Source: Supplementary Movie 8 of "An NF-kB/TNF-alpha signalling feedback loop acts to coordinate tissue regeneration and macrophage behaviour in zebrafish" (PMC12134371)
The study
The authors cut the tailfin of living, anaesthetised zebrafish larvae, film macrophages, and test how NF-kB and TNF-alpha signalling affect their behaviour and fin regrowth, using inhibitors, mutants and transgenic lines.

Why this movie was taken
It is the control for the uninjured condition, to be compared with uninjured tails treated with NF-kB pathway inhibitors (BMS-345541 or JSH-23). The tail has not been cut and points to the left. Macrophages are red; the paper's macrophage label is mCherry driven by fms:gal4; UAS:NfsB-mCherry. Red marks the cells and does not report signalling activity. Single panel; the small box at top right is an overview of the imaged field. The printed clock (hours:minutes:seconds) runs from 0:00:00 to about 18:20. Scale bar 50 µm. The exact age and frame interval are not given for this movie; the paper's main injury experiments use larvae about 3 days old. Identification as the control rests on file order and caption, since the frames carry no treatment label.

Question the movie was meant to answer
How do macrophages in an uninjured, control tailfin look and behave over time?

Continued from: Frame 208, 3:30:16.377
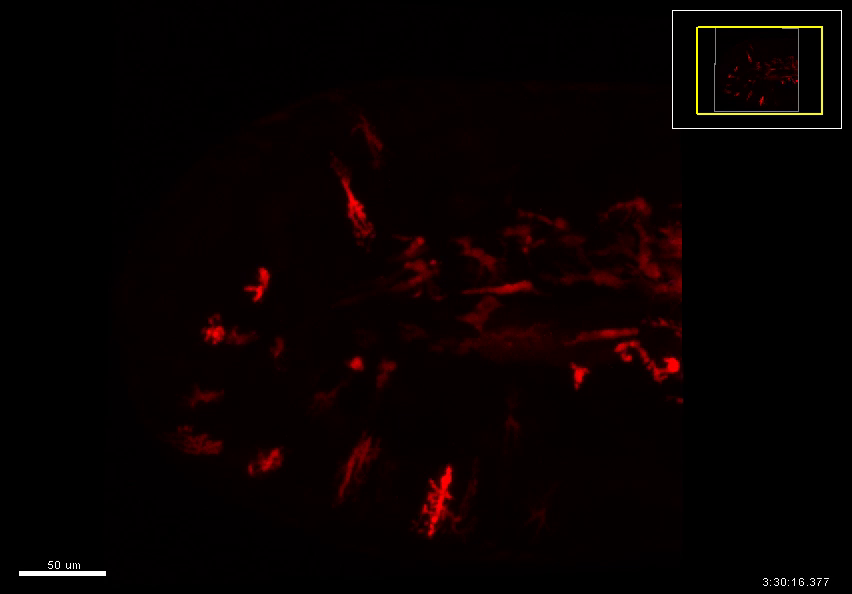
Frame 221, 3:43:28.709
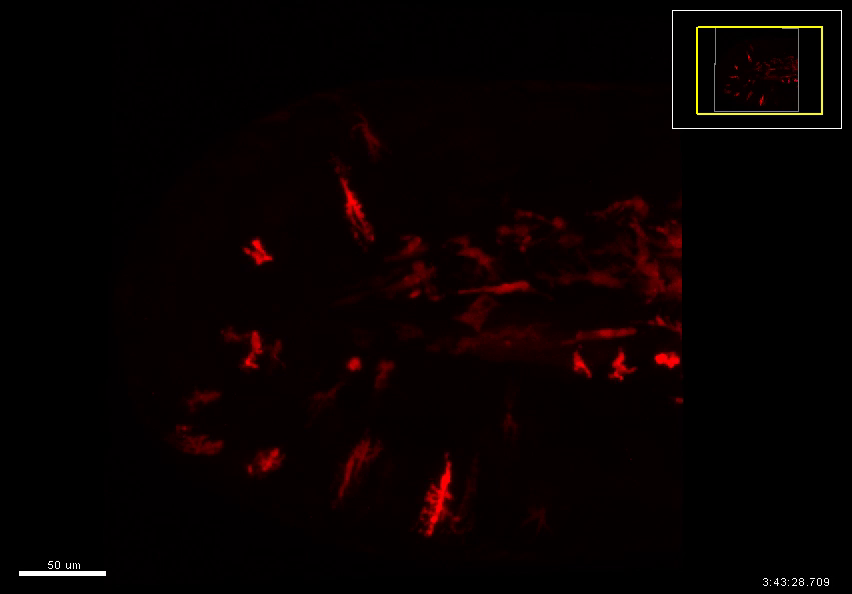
Patrolling macrophages pass over or part from their neighbours without leaving visible change in them, which fits brief sampling better than stable adhesion. The midline cell stretches across the dimmer branched cell by 3:37, reaching toward the next dim cell trunkward. By 3:43 it has shortened between the two, about 25 µm from its start, probably by pulling up its rear. The branched cell remains behind, so this reversal again keeps the patroller within its small range.

At the ventral trunk margin, the beaded link is gone by 3:37. The hooked cell uncurls and branches, while the boundary macrophage puts out arms, then compacts into two lobes. All three bright cells there now lie roughly 25 µm apart. Contact-triggered retraction could space them, but random parting fits equally well.

The dorsal cell moves nearly 20 µm dorsally and re-branches, so its slow phase was temporary. Unchanged images from 3:37 to 3:41 are probably repeats. Anchored cells stay put, and none gathers at the edge.

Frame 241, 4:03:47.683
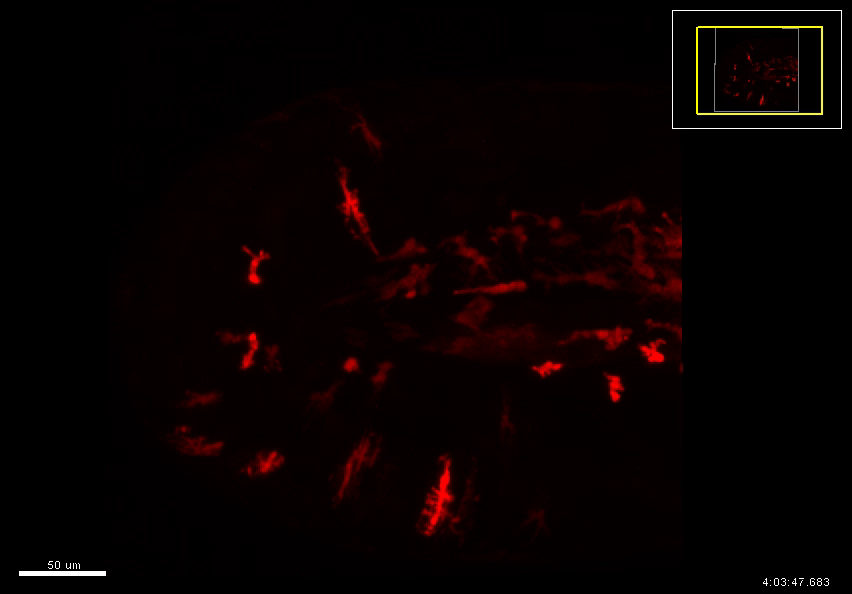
Patrolling macrophages keep probing and releasing their surroundings, and the trunk now shows dimmer motile cells too. At the ventral margin, the most distal bright macrophage stretches an arm to the dim strand's distal end by 3:50, arches away by 3:56, and is compact and branched about 20 µm from its start by 4:03, as if it let go and pulled in its rear. Its neighbour moves ventrally while the boundary macrophage moves toward the strand, so spacing is uneven and contact repulsion gains no support.

A thin, hooked cell appears just dorsal to the strand at 3:56 and is gone by 4:03, when the strand's trunkward end is lobed. It probably crawled onto the strand, although the strand could have remodelled itself. The strand as a whole keeps its shape while moving distally with the other dim trunk cells, all about 28–34 µm from their starting places, so it looks carried by the tissue.

The midline cell reaches ventrally and outward, then returns. The dorsal cell curls, shifts ventrally and forks again. The dorsal anchored cell lengthens a fine trunkward process. None gathers at the fin edge.

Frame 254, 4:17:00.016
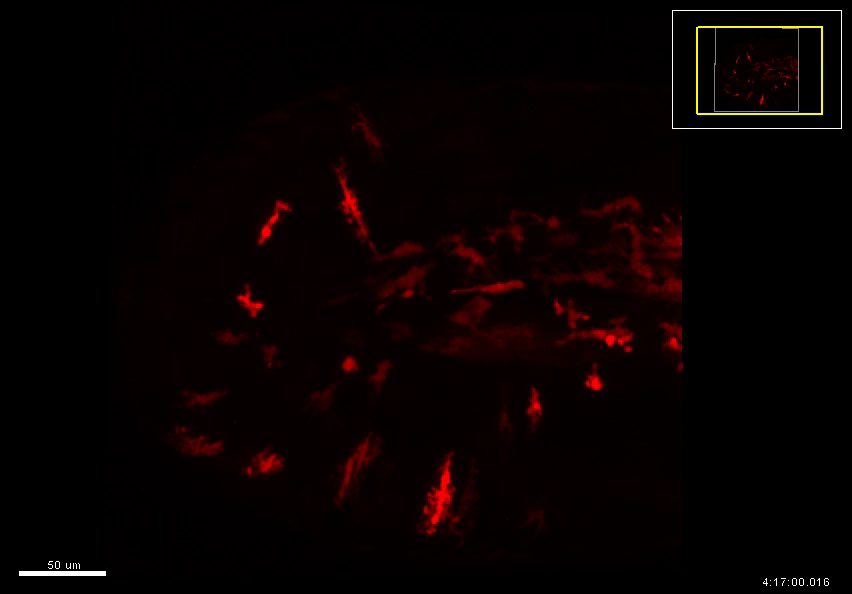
Patrolling macrophages appear to use the trunk-margin strand as a crossing point. Its distal end thickens by 4:09, then by 4:17 a lobed cell lies just dorsal to that end while the strand persists. This was probably the hooked cell seen earlier, which would have crawled along the strand and off it. That favours a traveller over remodelling, though identity was lost during the overlap. The bright boundary macrophage meanwhile moves about 20 µm distally and rounds up over the strand, with small knobs beside it; these could be retracting arms or blebs. New bright signal at the boundary suggests another arrival.

The most distal ventral macrophage rounds by 4:09, then elongates about 20 µm deeper in the ventral fin, probably a reorientation pause. Its neighbour extends a distal arm, then follows it and compacts.

The midline and dorsal cells both move over 25 µm dorsally, the dorsal one also turning trunkward. The midline cell's dim neighbours stay behind. A shared cue is possible, but earlier shared headings were brief. Anchored cells hold position and none gathers at the edge.

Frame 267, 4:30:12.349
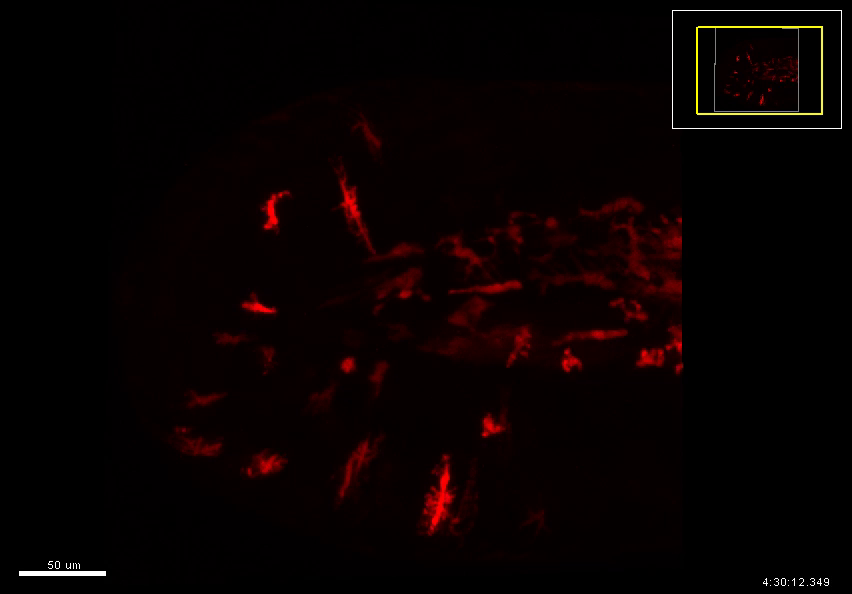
Patrolling macrophages at the trunk margin cross the dim strand and its surroundings without changing them. The bright boundary macrophage unrolls from its rounded state by 4:24, reaching trunkward and ventrally with a long, kinked body. By 4:30 it is compact and lobed beyond the strand, which remains whole and smooth, supporting a non-crawling structure crossed by travellers. The cell dorsal to the strand stretches distally, then turns ventrally, ending about 35 µm away as a branched cell on the margin. Another macrophage, probably an arrival from outside the imaged region, becomes lobed just dorsal to the strand's trunkward end.

In the ventral fin, the distal macrophage passes a dim, slender cell, trailing a curved arm across it at 4:24 before compacting on its far side. Its neighbour instead returns toward the margin, so it was not truly following.

The midline cell flattens into a spindle and the dorsal one curls into a crescent, both with little net travel; their shared dorsal run has ended, weakening the shared-cue idea. Anchored cells stay put, and none gathers at the edge.

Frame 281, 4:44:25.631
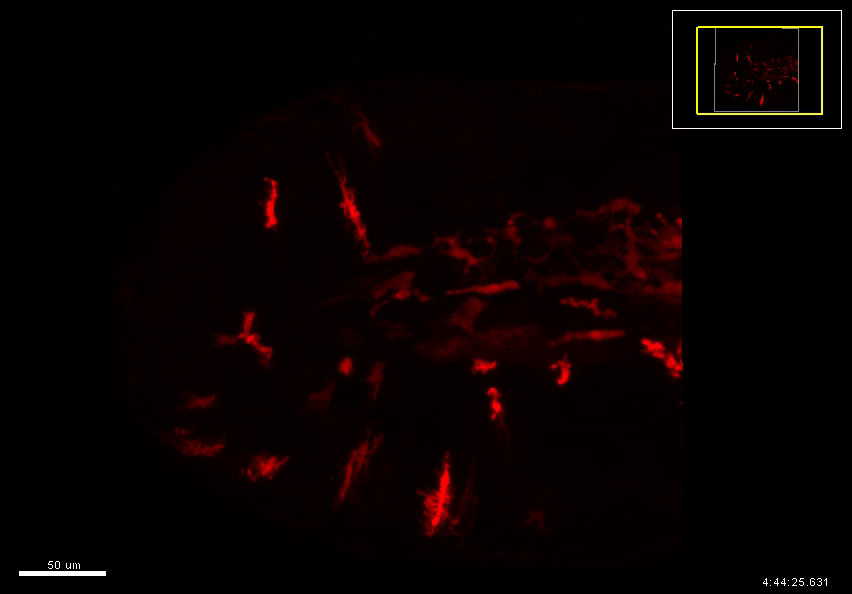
Patrolling macrophages converge again at the ventral trunk margin. The branched one there thins, pushes a foot ventrally by 4:37, and by 4:44 has compacted off the margin, about 23 µm away, probably by pulling its rear after the foot. It also looks brighter, which may mean it left deeper tissue. The ventral-fin macrophage shifts about 12 µm toward it and elongates, so their spacing halves to roughly 22 µm without contact; chance and mutual attraction cannot be separated.

The cell dorsal to the strand stretches into a thin, knobbly chain about 23 µm farther distally, while the strand stays whole. At the imaged boundary, bright bodies merge into one cluster, then elongate, so their number is uncertain.

The midline cell forks ventrally by 4:37, then lies across its two dim neighbours, another return to its small range. The dorsal crescent straightens in place. Near-identical images from 4:37 to 4:42 are probably repeats. Anchored cells hold position, and none gathers at the edge.

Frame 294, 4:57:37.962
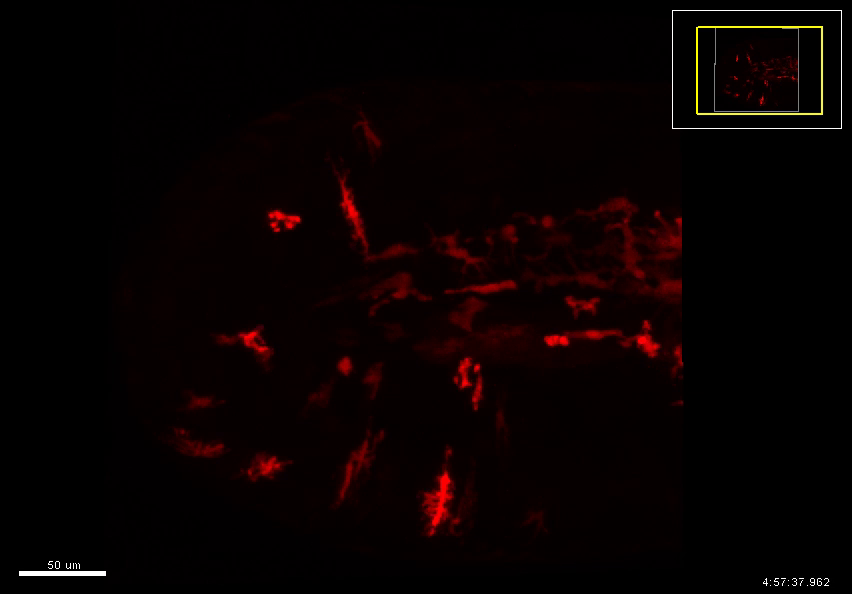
Patrolling macrophages at the ventral trunk margin now meet: the two that were closing on each other touch or overlap in a lobed mass by 4:50, then lie side by side as two branched bodies at 4:57. Contact favours neither mutual attraction nor a chance meeting.

The compact cell just trunkward of them stretches to the dim strand's distal end by 4:50, then pulls up its rear and settles there as a small two-lobed body, about 20 µm from its start. At the imaged boundary, the bright cluster resolves into two separate bodies, so it probably held at least two cells; one reaches the strand's other end. The strand stays intact between these visitors. The dim chain-like cell dorsal to it folds up, then re-branches with little net travel.

The midline cell retracts its dorsal arm over its dim neighbour. The dorsal rod becomes a cluster of round knobs about 10 µm away, probably contracted arms or blebs; fragmentation is possible but unproven. Images from 4:50 to 4:53 are probably repeats. Anchored cells hold position, and none gathers at the edge.

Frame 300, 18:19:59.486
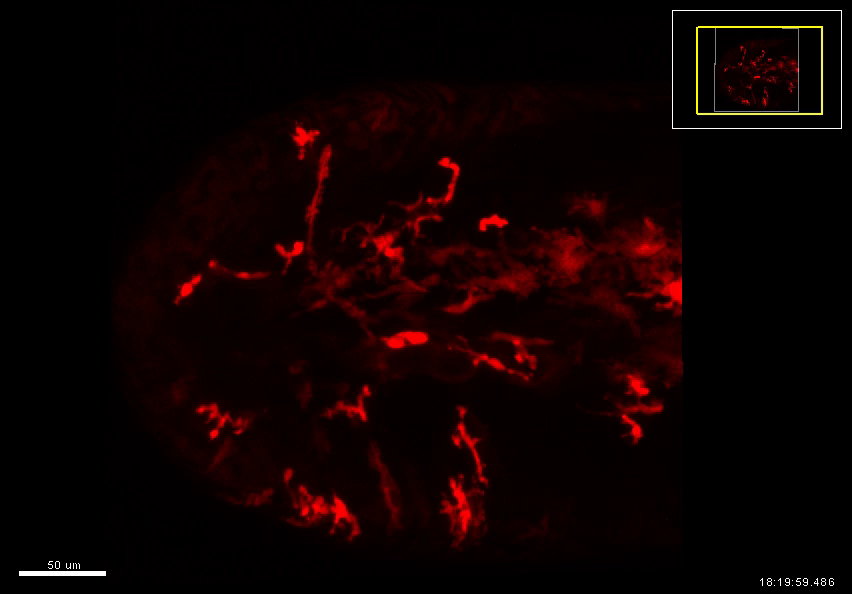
Over thirteen hours without a wound, the macrophages have rearranged and more bright cells occupy the fin fold, but they remain dispersed individuals. Several now lie farther out in the dorsal and distal fin, and a branched cluster sits near the ventral margin; no continuous band of cells lines the distal edge, so there is still nothing like wound recruitment. Separate bright bodies in the fin have roughly doubled or more, although branched cells can count as several. Patrol, entry from the trunk and some division could all contribute; brighter reporter or cells coming into focus could inflate the gain. A new diffuse glow, about two to three times the earlier level, follows the dorsal and distal fin margin but not the ventral fin nearer the trunk, so it is not simply a brighter display; label or autofluorescence in the skin, or out-of-focus cells, could cause it. The movie skips the interval, so individual patrollers and speeds cannot be followed.

The large ventral macrophage probably persists, about 15 µm from its earlier place and still finely branched; a dorsal rod may be the former elongated cell. The trunk-margin strand is no longer at its earlier site, as expected if the trunk kept advancing, but it cannot be identified for certain. "Anchored" therefore means stable for hours, not permanently. Rounded, hooked and branched forms coexist, so this control population remains varied.

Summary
An uninjured tailfin keeps macrophages as dispersed sentinels, apparently in two states: slow, elongated cells that hold position in the fin fold, and compact, changeable cells that patrol. From 0 to 5 h, patrollers reached out, pulled up their rears, paused beside neighbours and turned back. The midline patroller went outward between about 0:47 and 1:48, then reversed repeatedly near the same dim neighbours. It and the dorsal patroller each covered roughly 370–400 µm of path in just over four hours, near 90 µm/h as a lower limit, but ended only about 80 and 110 µm farther out. Ventral patrollers met and parted along the trunk margin (2:55–4:57), with traffic across the imaged boundary. Two rounded cells pinched into two bodies, near 1:08–1:21 and 2:01–2:09, and probably divided. Fin-fold cells mainly remodelled fine processes. By 18:20 more bright cells were spread through the fin, but none formed a band at the edge.

The dim trunk cells advanced distally together at about 8 µm/h, so they were probably carried by moving tissue; patroller steps are much larger than this. The movie holds no images between about 5:00 and 18:20.

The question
Macrophages in this presumed control fin are varied in shape, scattered and individually active. Some stay for hours, while others wander with frequent reversals, without gathering at the edge; two fin patrollers drifted outward overall, but no lasting shared direction was established. The frames at 0:00, 1:34, 2:55 and 4:03 show this best; 18:20 shows that the dispersed pattern survives despite more visible cells. The movie answers the descriptive question clearly for the first five hours and at one later moment. It cannot show whether NF-kB maintains this behaviour: that needs the inhibitor movies, replicate larvae and tracking. mCherry does not report signalling, the treatment label is inferred, and a new image appears only about every 7 minutes, which hides shorter pauses and bursts. In other uninjured 3-day tails, peripheral macrophages averaged about 156 µm/h (PMC6413720).

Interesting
First, patrollers repeatedly visit resident cells without visibly disturbing them (1:34, 2:29, 3:43). This could be contact sampling or shared paths. I am confident of the close approaches, not of membrane contact. Two-colour mosaic labelling and fast three-dimensional imaging, compared with randomised tracks, would test it.

Second, bright macrophages increase by 18:20, notably in the dorsal fin and near the ventral margin. Entry, division or developmental colonisation could explain this, as could stronger reporter or focus changes. The two probable divisions, each a smooth round body splitting into near-equal halves, make local proliferation one credible source; about 11% of macrophages divided in 16 hours in slightly younger larvae (PMC7237208). I am moderately sure of the gain in bright cells, unsure of its cause. Photoconverting trunk macrophages and adding a nuclear or cell-cycle marker would separate these.

Third, dim trunk cells move distally together, about 28–34 µm by 4:03 and up to 40 µm by 4:57, while ventral fin-fold cells barely move. An inhibitor-treated uninjured tail from the same study shows a similar advance of about 20 µm in five hours, so tail growth or straightening is likelier than macrophage migration; the cause is still unknown. Imaging notochord or muscle landmarks alongside, and identifying xanthophores with a pigment-lineage marker, would resolve it.

